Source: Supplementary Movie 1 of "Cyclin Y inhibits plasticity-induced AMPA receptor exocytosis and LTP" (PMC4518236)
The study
The authors change the level of CCNY, a cyclin family protein found in non-dividing neurons, in rat hippocampal neurons and test what it does to AMPA receptor trafficking and synaptic plasticity.

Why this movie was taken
It compares two live cultured hippocampal neurons (15-17 days in vitro, 32 °C) during chemical stimulation. Left panel, Control: mCherry plus SEP-GluA1. Right panel, CCNY-WT: overexpressed CCNY-WT-mCherry plus SEP-GluA1. Only SEP-GluA1 is shown: an AMPA receptor subunit carrying a pH-sensitive GFP that is quenched at low pH, so it mainly reports receptor at the cell surface. Pseudocolour shows intensity, apparently from purple (low) to white (high). Spines on dendrites are filmed. Glycine (200 µM, 3-5 min, Mg2+-free solution), used to activate synaptic NMDA receptors, is marked "Gly". Spinning-disk confocal, maximum projections of z-stacks. Clock in min:sec, 00:00 to 26:58. Scale not stated for the movie.

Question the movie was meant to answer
Does SEP-GluA1 signal in spines change over time around glycine stimulation, and does it differ between the control and CCNY-WT neurons?

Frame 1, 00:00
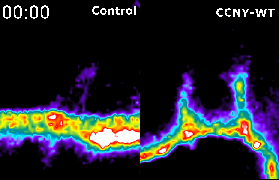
Each dendrite carries AMPA receptors, the glutamate-gated channels that provide most fast excitation, and at synapses these concentrate in spine heads joined to the shaft by thin necks. From other work, receptors cycle between recycling endosomes and the plasma membrane and diffuse in the membrane between shaft and spine. Glycine, as NMDA receptor co-agonist, with Mg2+ block removed, lets spontaneously released glutamate drive Ca2+ into spines; CaMKII signalling then promotes GluA1 exocytosis and synaptic trapping, a chemical form of LTP. The experiment asks whether excess CCNY alters that delivery.

No "Gly" mark is present, so both neurons appear to be at baseline. The control dendrite holds most of its SEP-GluA1 in the shaft, while a slender protrusion, probably a spine, has only a faint head and neck. The CCNY-WT dendrite bears two protrusions: one has substantial receptor signal along its length, the other is strong at its base and fades toward its tip. Bright shaft patches, saturated in the control, may include receptor in the near-neutral ER, where SEP still fluoresces, as well as surface clusters. Expression level and spine size differ between cells, so each spine's change from its own baseline will be more informative than this starting difference.

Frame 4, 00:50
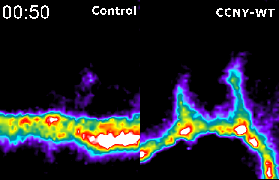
Both neurons still appear to be at rest, with no "Gly" mark, and neither spine population shows a sustained gain of surface receptor. This interval instead shows how much SEP-GluA1 varies before stimulation. In the CCNY-WT neuron, the more receptor-rich protrusion brightens slightly, then dims along its length and leans, leaving a slightly broader tip on a thinner stalk. Actin turnover normally makes spines move on this timescale, so the lean is probably ordinary motility. The dimming could reflect receptor diffusing toward the shaft or small focus changes, and is too brief to establish receptor loss. Its neighbour fluctuates without a clear trend.

The bright patches beneath both CCNY-WT protrusions persist, the one under the receptor-rich protrusion becoming more intense. They could be surface clusters or receptor in near-neutral ER at the spine base, so this need not mean exocytosis. The control spine head stays faint, with its neck barely detectable. Later glycine responses must exceed this fluctuation.

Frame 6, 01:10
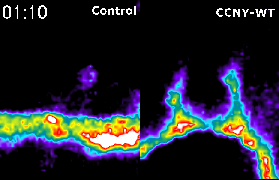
Both neurons still appear unstimulated, with no "Gly" mark, and receptor is shifting locally without a clear net gain in either neuron's spines. In the CCNY-WT neuron, the less receptor-rich protrusion first shows small foci along its stalk, then a broader knob partway up with only faint signal beyond it. This could be receptor gathering in a head-like swelling as actin reshapes the spine. A mobile ER element or a second overlapping spine would look similar, and 20 s is too short to call it insertion. The patch at its base loses intensity and spreads while the shaft between the protrusions dims, so the change is not a uniform rise.

The control spine head becomes rounder but stays faint, and its neck nearly drops out. Its dim centre might reflect receptor confined to the surface membrane, but signal this weak cannot settle that. Spine shape, as well as intensity, therefore varies before glycine.

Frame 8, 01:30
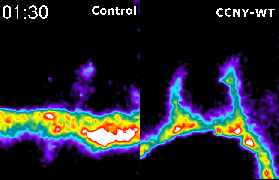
Both neurons still appear to be at baseline, with no "Gly" mark, and their receptor continues to redistribute without a sustained gain in spines. In the CCNY-WT neuron, the knob on the less receptor-rich protrusion narrows and sits slightly farther out by 10 s, then gives way to a thin streak of signal reaching toward the tip. This weakens my earlier idea of a head-like swelling. Receptor may have spread along the membrane as actin reshaped the spine, or a near-neutral ER element may have moved outward; focus could add to either. The neighbouring protrusion keeps its receptor, but its stalk thins and its tip becomes angular, while the patch at its base breaks into smaller foci.

The control spine's neck becomes visible again and its head gains a small brighter focus. Faint signal on the opposite side of the shaft rises too, so a slight focus or position change is likelier than receptor insertion in this spine.

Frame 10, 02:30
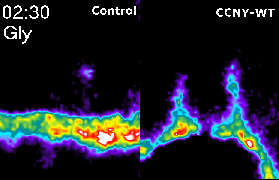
Glycine has reached both neurons by 02:30, so NMDA receptors should now be admitting Ca2+, but SEP-GluA1 falls rather than rises. Both shafts remain bright at 01:50 and dim within the next 40 s: the control's saturated patch shrinks and splits, while the CCNY-WT shaft between its protrusions drops to a faint bridge. The receptor-rich CCNY-WT spine rounds its tip, then dims, its stalk signal breaking below a small knob; its neighbour keeps only a thin, weak streak. The control spine head stays faint, with its neck almost lost.

Loss in both genotypes, and in shaft as well as spines, argues against a CCNY effect or selective synaptic removal. Solution exchange could have shifted focus. In other work, NMDA receptor activation acidifies the cytosol and near-neutral ER, quenching internal SEP without moving receptor; that may contribute here. Endocytosis is possible but not needed. Any potentiation-linked insertion is not yet visible, and later gains should be judged against the pre-glycine baseline, not this dip.

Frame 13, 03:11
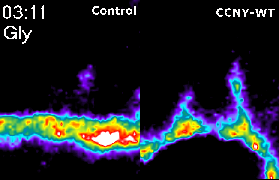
Both dendrites still hold less SEP-GluA1 than before glycine and recover only a little of the early loss, and neither neuron shows a clear gain of receptor in its spines. The control's saturated patch enlarges again by 03:01, but its shaft stays about a tenth below its resting level; the CCNY-WT shaft recovers only a thin bridge. A rebound this small cannot separate a focus shift during solution exchange from acid quenching or endocytosis.

The clearest change is in the less receptor-rich CCNY-WT spine, whose signal retreats toward its base and falls below half its resting level by 03:11. Actin-driven shortening, tilt or removal of receptor from its tip would each do this. In the receptor-rich spine, stalk signal briefly fills in, then thins, while the knob persists as a compact oval with a slightly brighter core. Receptor may be collecting in a spine head, where CaMKII-dependent trapping would hold it, but lateral redistribution is as likely. The control head stays faint, only becoming more elongated. Any potentiation-linked insertion is still not evident.

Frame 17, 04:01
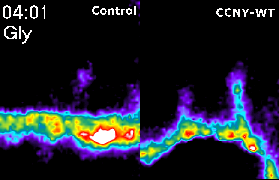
Roughly two minutes into glycine, NMDA receptors should still be admitting Ca2+, yet neither neuron shows a sustained gain of spine receptor. The receptor-rich CCNY-WT spine comes closest: its signal joins into a continuous stalk, lengthens toward the tip through 03:51, then retreats to a compact knob by 04:01, leaving mainly a better-filled neck. A reversal within 10 s suits spine motility, focus change or receptor diffusing between shaft and head better than lasting insertion, and weakens my suggestion of progressive trapping in the head.

Its neighbour keeps losing signal, ending as a faint, diffuse protrusion. The patch at its base peaks around 03:31-03:41 and then falls, so receptor has not simply drained from spine into base; tilt out of focus is as likely as endocytosis. The shaft between the two spines refills into a continuous bridge, extending the recovery from the early dip. The control shaft stays bright with a fluctuating side patch, and its spine head remains faint.

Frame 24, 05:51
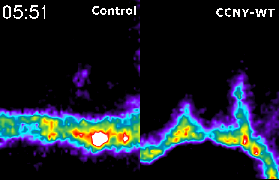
Glycine exposure ends between 05:41 and 05:51, after at least 3 min, so NMDA receptor drive should now be falling. In other work, the kinase signalling and exocytosis it triggers outlast the stimulus, so insertion could still follow. So far neither neuron shows a lasting gain of receptor in its spine heads.

The receptor-rich CCNY-WT spine fills along its stalk through 04:51, drops abruptly by 05:11, then keeps a small knob on a shorter stalk whose base is broader and brighter than at 04:01. Its neighbour reverses its earlier loss with a small focus at 04:31-04:51, then shortens into a cone with receptor mainly at its base. Both spines may be shortening as actin reorganises, with receptor spreading into their bases; tilt or focus change could look similar. Local exocytosis at the bases is possible, but adjacent shaft patches fluctuate too.

The control spine head remains faint and becomes patchy, with its neck still almost undetectable, while part of its shaft dims at 05:51.

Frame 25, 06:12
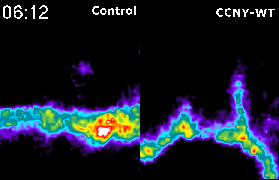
About 20-30 s after glycine was withdrawn, neither neuron gains receptor in its spine heads, and SEP-GluA1 falls along much of both dendrites. The CCNY-WT shaft between the two spines fades to a faint bridge, and the control shaft dims and narrows away from its saturated patch, which shrinks while signal beside it spreads. A second shared dip at a solution change favours a focus or position shift, and both dendrites are slightly displaced. If glycine-driven acidification had been quenching internal receptor, its relief should brighten the signal, though pH can recover slowly. Early endocytosis remains possible.

The receptor-rich CCNY-WT spine thins along its stalk and its signal reaches farther toward the tip, while its base weakens. This reversal argues against the lasting shortening and local insertion at the base I suggested at 05:51. Its neighbour stays a short cone with less signal. The control spine head remains faint and its neck nearly absent. Any insertion outlasting the stimulus is not yet visible.

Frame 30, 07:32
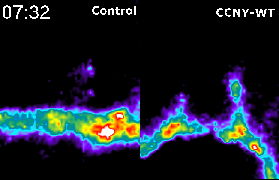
Between about 40 s and 2 min after glycine ends, the control dendrite does not regain the shaft SEP-GluA1 it lost, and neither neuron shows a clear net gain of receptor in its spine heads. The control shaft fluctuates, dipping again at 07:12, but averages a quarter to a third below its pre-glycine level; the CCNY-WT shaft beside the spines recovers only in part. The control loss had begun by 05:51, before the dendrite shifted position, and it persists, so a focus change may not be the whole cause. Lasting removal of surface receptor from the shaft remains possible.

The receptor-rich CCNY-WT spine changes most in how its receptor is distributed: signal fills the stalk at 06:32, shifts toward a wider upper portion by 06:52, and becomes a compact oval as the neck dims by 07:32. Receptor may be collecting in a head, but similar ovals came and went during glycine, so trapping is unproven. A focus at its base is brightest at 06:32, then disperses within 30 s, suggesting moving receptor or ER rather than lasting insertion. The neighbour stays short.

The control spine head acquires a small focus at 07:12 that persists at 07:32. This could be early clustering, but it is weak and resembles the pre-glycine focus.

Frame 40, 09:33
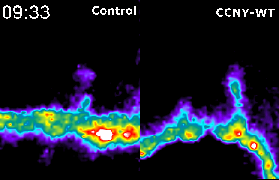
Two to four minutes after glycine, the control spine gains SEP-GluA1 clearly for the first time. A small bump on the shaft at 08:22 extends into the lower neck by 08:52-09:03 and remains as a distinct nub at 09:33. Signal over the whole protrusion has by then risen to nearly twice its resting level, above anything seen before glycine, while the control shaft stays about a third below its own resting level, so a general brightening cannot explain it. Receptor may be diffusing in from the shaft or being inserted locally; in other work, glycine drives GluA1 exocytosis from recycling endosomes in spines (PMC6193507). A near-neutral ER element entering the neck, or a new stubby protrusion overlapping this spine, would look similar. The head brightens between 08:02 and 09:03 but falls back by 09:33, so the gain is concentrated below it.

The receptor-rich CCNY-WT spine keeps its oval, with the neck intermittently refilling, but stays about a third below its resting signal. Its neighbour stays short and weak as the patch at its base dims. Neither matches the control's gain.

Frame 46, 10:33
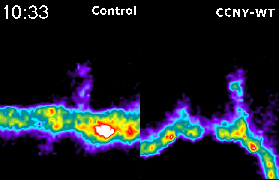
Three and a half to five minutes after glycine ended, the control spine keeps its extra receptor even as that receptor changes form. The nub at its base separates from the shaft by 09:43 as a compact punctum in the lower neck, weakens through 10:13, and by 10:23 spreads into more diffuse neck signal. The neck still holds about three times its resting signal, so the compact cluster is short-lived but the gain is not. A surface cluster may have dispersed by diffusion along the neck; in other work, newly inserted GluA1 either diffuses away quickly or stays near its site of fusion (PMC6193507). A near-neutral ER element spreading in the neck would look similar. Acidic recycling endosomes would be largely quenched, so the punctum need not mark exocytosis. The head gains nothing and looks patchier.

The receptor-rich CCNY-WT spine keeps a head focus, but its oval shrinks and its neck dims by 10:33. Its base intensifies through 10:23, then falls, while the shaft bridge fades, so receptor is still fluctuating locally. The neighbour remains short. Both stay below their resting signal, unlike the control spine.

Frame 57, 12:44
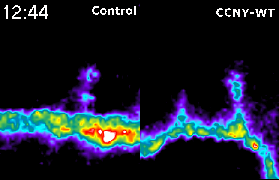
Five to seven minutes after glycine ended, the control spine still holds more SEP-GluA1 than at rest and its head now joins the gain. A small head focus appears by 10:53, persists through most frames to 11:54, spreads at 12:14 and ends as a brighter arc at 12:44, while the nearby shaft does not brighten. Receptor may be inserted or trapped in the head, but the head's rise is small and only just exceeds its pre-glycine range.

The neck carries the larger gain. Its signal gathers near the shaft at 11:13, dims through 11:54, and forms a broader lower-neck focus by 12:34-12:44, never returning to its resting level. Re-forming at one place suggests a favoured site for surface receptor or a near-neutral ER element.

The receptor-rich CCNY-WT spine extends its oval down the stalk, then fragments into foci without net gain. Its neighbour regains a narrow basal focus, and the shaft bridge refills by 11:54 and holds, probably through redistribution or refocusing. Both CCNY-WT spines remain below their resting signal.

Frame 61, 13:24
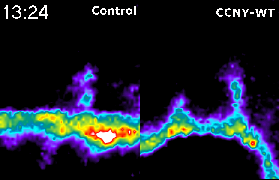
About seven and a half minutes after glycine ended, the control spine strengthens its gain at two sites, one in the head and one in the lower neck. Both dim slightly at 12:54 and recover together, the head regaining a compact focus and the neck cluster becoming its broadest by 13:24. The protrusion then carries between two and three times its resting signal, and over half of that lies in the neck. The shaft's saturated patch also enlarges at 13:24, so position or focus may add to the final step, but the shaft as a whole remains well below its resting level. Sustained enrichment of this kind is what LTP-linked delivery of GluA1 predicts, if the signal is surface receptor; near-neutral ER in the neck remains possible.

In the less receptor-rich CCNY-WT spine, signal moves up the stalk, peaks as a focus at 13:04, then thins and gives way to a broad, brighter base. Receptor or an ER element may have entered and withdrawn as actin reshaped the spine; lasting insertion is unlikely. The receptor-rich spine's foci merge into a compact oval that then elongates, probably redistribution, with no gain over its resting signal.

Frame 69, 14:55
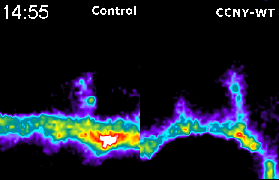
About nine minutes after glycine ended, the control spine holds SEP-GluA1 at more than twice its resting level and concentrates it into a tighter neck cluster. The cluster dims at 13:44, splits into two small foci by 14:04, then rejoins and stays compact from 14:24, ending with a brighter core. Because the nearby shaft does not brighten in step, focus alone is a weak explanation; receptor is probably being confined at this site, although a near-neutral ER element still fits. The head is less steady: its focus fades at 13:44, is weak again from 14:04 to 14:34, and returns at 14:45, so the enrichment lies mainly in the neck.

In the CCNY-WT neuron, the receptor-rich spine shifts receptor between an oval, a thin stalk and a small head focus without net gain. Its neighbour briefly refills its stalk at 14:14, then fades as its base flattens and dims, probably through redistribution or tilt. The richer spine stays near half its resting signal and the neighbour near a quarter, so the two neurons have moved in opposite directions.

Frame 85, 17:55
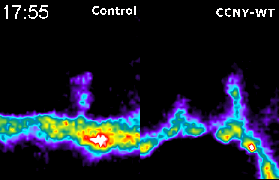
From nine to twelve minutes after glycine, the control spine keeps about twice its resting SEP-GluA1 but holds it more loosely. The compact neck cluster disperses by 15:35 and re-forms as streaks or small foci dimmer than at 14:55, yet total neck signal stays at least three times its resting level. Receptor is probably spreading within the spine and regathering rather than leaving it; near-neutral ER changing shape in the neck remains possible. The head gains a focus at 15:55, its brightest moment so far, loses it by 16:25, and shows a weaker rise at 17:05-17:15 that also fades, so the head itself is only briefly enriched.

In the CCNY-WT neuron, the receptor-rich spine loses and regains its head focus, ending with a slightly brighter one on a continuous stalk, within earlier fluctuation and still well below its resting signal. Its neighbour rebuilds a cone, flattens at 17:25, then narrows again, as reversible actin remodelling or tilt would produce. The shaft bridge fades by 17:45-17:55 while patches on both sides intensify. Local redistribution or a focus change is likelier than receptor loss, and the gap need not mean the dendrite is broken.

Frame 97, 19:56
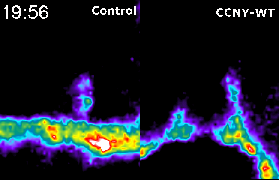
Twelve to fourteen minutes after glycine, the control spine gathers its retained SEP-GluA1 back into a steady neck cluster, and the protrusion reaches about two and a half times its resting signal. The cluster strengthens by 18:16, changes shape but stays well above the head's intensity, and ends compact with a brighter core. The saturated shaft patch breaks up at 18:56 while the cluster persists, so a shared focus change explains it poorly. Receptor is probably retained there, perhaps in a surface cluster or in the head of a shorter spine overlapping this one; near-neutral ER remains possible. The upper head only flickers.

The receptor-rich CCNY-WT spine keeps its head focus through most frames to 19:36, then dims and splits it, while its base stays broad. Its neighbour alternates between cone and short knob. The shaft bridge thins further, with a brief partial return at 19:36. The richer spine remains near half its resting signal and its neighbour near a fifth. The two neurons thus differ, though the CCNY-WT shaft has dimmed too, so not all of that loss need be specific to spines.

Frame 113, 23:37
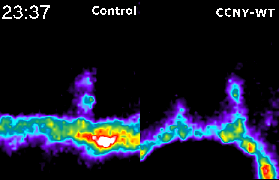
Fourteen to eighteen minutes after glycine, the control neuron keeps its spine enriched in SEP-GluA1, at about two and a half times the resting signal, while receptor signal declines in part of its shaft. The neck cluster is strongest between 21:06 and 21:47 and somewhat dimmer by 23:37, but stays compact throughout, extending its steady retention past five minutes. A stable surface cluster or the head of a shorter, overlapping spine now fits better than a passing transport element; an ER element that stays put remains possible. A shaft patch away from the spine fades, probably by diffusion or ER rearrangement, while the saturated patch persists, so uniform bleaching explains little. The upper head only flickers.

In the CCNY-WT neuron, the shaft bridge begins to refill at 21:36, is continuous by 21:57 and holds through 22:37, then becomes patchier, as the neighbour's basal signal spreads along the shaft. Receptor is probably redistributing there. The receptor-rich spine ends with a compact, bright-cored oval above a dim neck, a form seen before, without gain over its resting signal. Persistent enrichment is therefore confined to the control spine.

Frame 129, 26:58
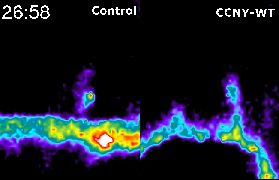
Eighteen to twenty-one minutes after glycine, the control neuron still holds SEP-GluA1 at its neck site, about six times the resting signal there, while the head above fades to a faint haze below its own resting level. Total cluster signal is on a plateau rather than still climbing; the dense core at 26:58 flares only in that last frame. Retention this long, beside a shaft that stays well below its resting level, is explained poorly by focus alone. Receptor insertion with trapping could sustain it, though near-neutral ER remains possible.

The CCNY-WT neuron shows no comparable build-up: the receptor-rich spine's core dims into a ragged patch at about half its resting signal, its neighbour keeps about a fifth and only reshapes into a broader cone, and the shaft bridge opens again by 26:28. A bright shaft patch beyond the spines also fades, probably through redistribution or focus.

The control protrusion therefore gained receptor signal after glycine and held it, while neither CCNY-WT spine did. If the cluster is surface receptor, perhaps in a short spine's head, this is consistent with excess CCNY restraining delivery, though one neuron each cannot prove it.

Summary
AMPA receptors containing GluA1 cycle between recycling endosomes and the dendritic surface, diffuse along the membrane and are trapped at spine synapses. Glycine with Mg2+ removed lets NMDA receptors admit Ca2+; in other work, this inserts GluA1 lastingly into the surface (PMC2794868). Before glycine (00:00-01:50), receptor signal already fluctuated in both neurons as spines moved. Glycine (marked by 02:30, ended between 05:41 and 05:51) brought no immediate spine gain. Both dendrites dimmed near the solution changes; the control shaft then settled about a third below its start, from focus, acidification or real loss. From about 08:22 the control protrusion gained SEP-GluA1 and kept it, at about twice its resting level or more from 12:54 onward. Most of the gain lay in a cluster just below the faint head. The cluster tightened, spread and re-formed, was steady from about 18:16, and reached a plateau; its bright core at 26:58 was a last-frame flare. In the CCNY-WT neuron, the receptor-rich spine fell to about half its starting signal, and its neighbour shortened into a cone with about a fifth.

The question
Yes, for these two neurons. SEP-GluA1 in the control protrusion rose to about 2.5 times baseline, starting two to three minutes after glycine and lasting to the end, while its shaft signal fell. The upper head gained only briefly. Neither CCNY-WT spine gained. Loss in the richer one roughly tracked its dimming shaft, so the firm finding there is absence of a rise rather than removal specific to the spine. In the study's companion movie, a protrusion of a CCNY-knockdown neuron brightens about fourfold while its shaft holds steady, and the spine head of the rescue neuron does not gain. This fits CCNY restraining glycine-driven delivery, provided the control cluster is surface receptor in a spine. One neuron each, a faint control start that makes fold changes approximate, unequal starting signal, possible focus change and no visible mCherry to show spine volume leave the effect and its cause unproven. Quantification across many spines and cells is needed.

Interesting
The control cluster appeared at one site minutes after glycine ended and persisted, while the head above stayed faint. It could be a short, overlapping spine gaining receptor, or ER lodged in the neck; NMDA receptor activity can itself increase spine ER (PMC4237958). I am confident of the lasting gain, unsure of its identity. A brief acid wash would separate the fast surface loss from slower quenching of ER signal; the mCherry channel and a PSD-95 marker would reveal a spine head.

The less receptor-rich CCNY-WT spine went from a slender protrusion to a short cone, with most of the loss by 04:01, during glycine. Actin-driven shortening is possible, but tilt or receptor loss from its tip would look alike; confidence is low. Following its mCherry outline in three dimensions, with and without glycine, would separate these.

The CCNY-WT shaft signal repeatedly thinned or broke between the two spines, then refilled. This stretch may hold little receptor or ER, or pass in and out of focus. The recurrence is clear, the cause uncertain. Single-particle tracking of surface GluA1 with an ER marker would test it.

